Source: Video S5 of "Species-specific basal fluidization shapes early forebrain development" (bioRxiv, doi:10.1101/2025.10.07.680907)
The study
The authors grow cerebral organoids from human, gorilla, chimpanzee and mouse stem cells and compare tissue dynamics and mechanics in the early neuroepithelium, before and around the onset of neurogenesis.

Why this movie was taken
To look at cell neighbour relationships in live organoids, imaged by confocal microscopy at the basal surface of the neuroepithelium. Five panels, left to right, as labelled: human day 10 (hum d10), human day 15 (hum d15), gorilla day 10 (gor d10), gorilla day 15 (gor d15), and day 10 human organoid overexpressing N-cadherin (ncad o/e d10). Magenta is SiR-actin, used here to show cell membranes. Green dots are added by the authors to mark T1 transitions (neighbour exchanges: one junction shrinks and an orthogonal one expands). The printed clock runs from 0 to 60 min over 13 frames, which suggests 5 min per frame; the methods give 10 min for rearrangement imaging, so the interval is unsure. Scale bar 5 µm.

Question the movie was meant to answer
Do cells at the basal surface change neighbours over time, and does this differ with species, stage or N-cadherin level?

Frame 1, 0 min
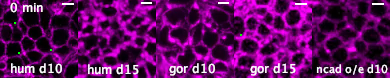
Neuroepithelial cells in these organoids are elongated neural progenitors that normally span the tissue from an apical, lumen-facing surface to the basal surface imaged here. Under each membrane lies an actin cortex. In neuroepithelia generally, myosin pulls on this cortex while N-cadherin couples it between neighbours, most strongly in the apical junction belt; basal contacts lack that belt and may be freer to remodel. In a T1 transition, two cells lose a shared contact and two others gain one, so tissue can rearrange without tearing. The movie tests whether this happens basally, and whether species, the approach to neurogenesis or extra N-cadherin alters it.

At the start, day 10 human cells form a closely packed mosaic, with SiR-actin tracing thin, mostly single borders around polygonal to rounded profiles. Day 10 gorilla profiles are more uneven, some large and some narrow and wedged between neighbours. At day 15 in both species, smaller profiles sit among broad actin-rich regions, perhaps because thin basal processes crowd between larger cell sections, although an oblique optical plane could look similar. N-cadherin-overexpressing cells are rounded, with broader, more diffuse borders than day 10 controls. The authors mark three T1 sites in day 10 human and one in day 15 gorilla tissue, but one frame cannot show exchange.

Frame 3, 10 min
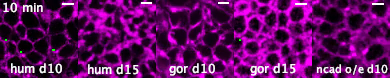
Neuroepithelial cells are reshaping their basal profiles within minutes. In day 10 human tissue, a core group of cells stays recognisable, but the broad cell beside the lower marked site narrows to a sliver while the cell to its right widens slightly, so area passes between neighbours. To the upper left, one cell swells at 5 min, and the smaller profile between it and the core group is fading by 10 min. The authors drop their upper-left mark there and add one along the swelling cell's lower edge; the right-hand mark stays near a meeting point of several cells. Cortical myosin probably shortens some contacts, but a cell body leaving the plane could also make a profile fade.

In day 15 gorilla tissue, a rounded profile about 6 µm wide opens by 5 min in a formerly actin-rich area and persists at 10 min. That resembles a cell body or nucleus moving into the optical plane, or focal drift, more than a T1. Day 10 gorilla cells largely keep their arrangement, including one with a persistent actin-rich crescent, while others change shape. N-cadherin-overexpressing profiles also change, so unmarked tissue is not static; day 15 human borders remain too diffuse to assign exchanges.

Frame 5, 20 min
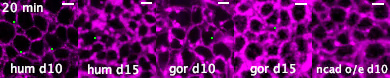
Day 10 human cells are trading basal area and gaining contacts. The profile that was fading at the upper left is nearly gone by 15 min, and by 20 min the enlarged cell beside it shares a single border with the central cell below, where a third cell had separated them. This is a new basal contact, but made as an intervening profile vanished, so it could reflect a cell body leaving the plane rather than a four-cell T1. Just above, another small profile shrinks from 10 to 20 min to about half its area, while the sliver at the lower site begins to reopen. The authors' marks rise to four at 15 min, then return to three. In the mouse spinal cord, nuclear migration changes apical cell area and promotes T1s [PMC10344780]; a basal counterpart is possible here.

In day 15 gorilla tissue, the newly opened profile contracts from about 6 to 5 µm, while a different cell at the lower left widens to nearly 7 µm by 15 min, then holds. In day 10 gorilla tissue, the actin crescent is no longer recognisable, and smaller profiles occupy its place. Marks now appear in day 15 human and day 10 gorilla tissue. N-cadherin-overexpressing profiles still change shape but remain unmarked; shape change alone does not show neighbour exchange.

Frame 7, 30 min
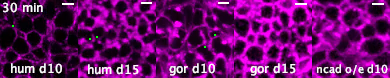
A day 10 gorilla cell loses a basal contact. At 20 min, the rounded cell between the central cell and its right-hand neighbour still shared a single border with the cell below. By 25 min it shrinks away upward, and a broad actin-rich zone replaces that border just where the authors add a second mark. This fits the first half of a T1, although the shrinking cell may also be leaving the plane. Left of the central cell, two stacked profiles become one by 25 min, probably because one slipped out of plane, since T1s do not merge cells.

N-cadherin-overexpressing cells change strikingly too. By 25 min a diffuse actin-rich patch about 8 to 9 µm across replaces several hollow profiles, and by 30 min it breaks into bright clumps and darker profiles. A plane grazing a rounded cell's cortex would look like this; actin assembly or tissue shift is also possible.

Day 10 human cells keep reshaping: the sliver at the lower site has reopened to about 6 µm by 25 min, while the cell below the core group collapses to a remnant and the one above it broadens, then narrows. By 30 min marks fall to one there and to none in day 15 gorilla tissue, but rise to two in day 15 human tissue, suggesting sporadic exchanges in these four conditions.

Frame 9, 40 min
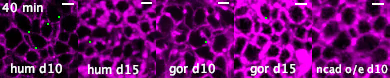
A narrow cell profile pushes between two day 10 human cells that had been neighbours. At 30 and 35 min the central cell and the cell to its lower left share one border, with a tiny profile wedged at its upper end. By 40 min that profile is a sliver roughly 2 µm wide running down between them to the cell below, so two borders replace one. Loss of one contact and gain of an orthogonal one is what a T1 predicts, and the authors mark both ends of this site at 35 and 40 min. Junction shortening may drive it, but a process rising into the plane could also separate them. Above, another cell narrows from about 6 to 2 µm while its left neighbour broadens. Marks rise to three, then four.

N-cadherin-overexpressing cells also trade area without a marked T1. One rounded profile shrinks from about 5 to 3 µm, mostly after 35 min, as its lower-left neighbour enlarges toward the large right-hand cell; a compact actin spot sits where they approach. A hollow profile reappears where the actin patch broke up, favouring out-of-plane movement over lasting actin assembly.

In day 15 gorilla tissue, actin-rich areas appear abruptly at 35 min and partly recede, and a mark returns at 40 min. In day 10 gorilla tissue, the central and right-hand cells now face each other across one broad, actin-rich boundary beside the mark, perhaps the new contact of an exchange.

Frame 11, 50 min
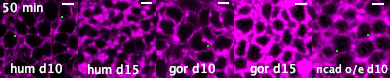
N-cadherin-overexpressing cells are not locked in place: the authors mark their first two T1 sites here at 45 min, and both remain at 50 min. The small profile that had been shrinking is lost in diffuse actin by 45 min, and a lower-left cell narrows beside one mark. Extra N-cadherin probably still allows contacts to turn over, though the broad borders hide the actual loss and gain of contacts.

Day 10 human cells appear to remodel fastest, with marks rising to five, then falling to two. As best I can follow it, the profile that had pushed in beside the central cell widens to about 3 µm by 45 min and stays there at 50 min, while the marks at its ends go. Its insertion therefore lasts, as expected of a completed exchange. The narrowed upper cell instead widens again to nearly 4 µm by 45 min, so that change was reversible. By 50 min the wider group is too rearranged to trace securely.

In day 10 gorilla tissue, a neighbour expands to about 7 µm against the central cell. The marked, actin-rich meeting point beyond it persists without resolving into thin borders, suggesting a slow or stalled exchange. Day 15 gorilla cells largely keep their arrangement, and both day 15 tissues are unmarked by 50 min.

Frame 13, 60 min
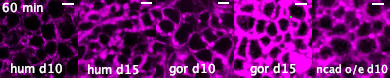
Basal cells keep remodelling to the end, but the authors mark few exchanges: day 10 human marks fall from two to one to none, and both N-cadherin marks disappear by 55 min. The lower-left N-cadherin-overexpressing cell broadens at 55 min, then flattens, while its large right-hand neighbour persists, so these tissues still deform with extra N-cadherin.

In day 10 gorilla tissue, the wedged cell above the central cell opens wider while the upper-left neighbour lengthens. The long-lived mark is gone at 60 min, yet an actin-rich meeting point remains, so that exchange may have ended, but I cannot resolve a thin new contact.

Day 15 gorilla tissue gains a mark at 55 and 60 min, while an actin-rich area doubles to about 55 µm² at 55 min, engulfs a small profile and then partly recedes, probably a surface crossing the plane. In day 15 human tissue, actin forms long bands by 55 min as the tissue shifts by about 2 µm, possibly tilted processes brought into the plane.

Overall, marks appear in every condition and most often in day 10 human, but blurred borders may hide exchanges elsewhere, and one small field cannot establish rates.

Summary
Neuroepithelial progenitors span the tissue, and their actin cortex and cell contacts let them change shape while staying packed together. In this movie, their basal profiles reshaped within 5 to 10 min in all five conditions. Day 10 human cells appeared to trade area fastest: one profile vanished by 20 min and let two separated cells meet, and a sliver pushed between two neighbours at 40 min and persisted at 50 min. Other human profiles narrowed and reopened. In day 10 gorilla tissue a cell lost its contact with the cell below by 25 min, but the actin-rich meeting point left behind never resolved into thin borders. Day 15 tissue in both species had broader actin-rich areas between profiles. A gorilla day 15 profile opened by 5 min, then shrank, and bright actin-rich areas spread there from 35 min; human day 15 actin formed bands by 55 min. N-cadherin-overexpressing cells lost and regained profiles around an actin patch from 25 to 40 min. Cortical contraction probably drove some of these changes, and movement through the optical plane others.

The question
Partly answered. Basal cells do change neighbours in day 10 human tissue: between 35 and 40 min one shared border became two as a third profile slid between, at a site the authors mark. The profile could instead have risen into the plane. Day 10 gorilla tissue shows a contact lost, but no clear new one. The authors mark T1s in every condition, so exchange probably occurs in all five. Linking marks that persist between frames gives roughly nine sites in day 10 human, four in day 15 gorilla and two each in day 15 human, day 10 gorilla and N-cadherin overexpression, where marks appear only at 45 and 50 min. Fewer sites with extra N-cadherin or later stage in human would fit stabilised contacts, but gorilla does not show a fall with stage here. One small field per condition, blurred borders, display brightness that rises in some panels and an uncertain frame interval prevent any firm comparison of rates.

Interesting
1. Day 10 human profiles can narrow and reopen within minutes, as one did from 0 to 25 min and another from 30 to 45 min. Cells may pulse in area, with only some pulses ending in exchange. I am moderately sure of the reversals, but not of their cause. Faster volume imaging with a myosin reporter, with and without ROCK inhibition, would test for contractile pulses.

2. Profiles vanish or open in place, and in day 10 human tissue two cells met where a third had vanished. Nuclei or cell bodies moving along the apicobasal axis might displace neighbours and trigger exchanges. In the mouse spinal cord, nuclear migration does promote rearrangement at the apical surface [PMC10344780]. My confidence is low to moderate here, since focal drift could contribute. Nuclear and membrane labels imaged in 3D would separate these.

3. Day 15 human actin forms long bands by 55 min. Basal processes or early neurites might be tilting or crowding at this surface, or the plane might have shifted, since the tissue moves about 2 µm at that time. My confidence is low. Sparse membrane labelling, with staining for SOX2 and an early neuronal marker such as TUJ1, would identify the structures.

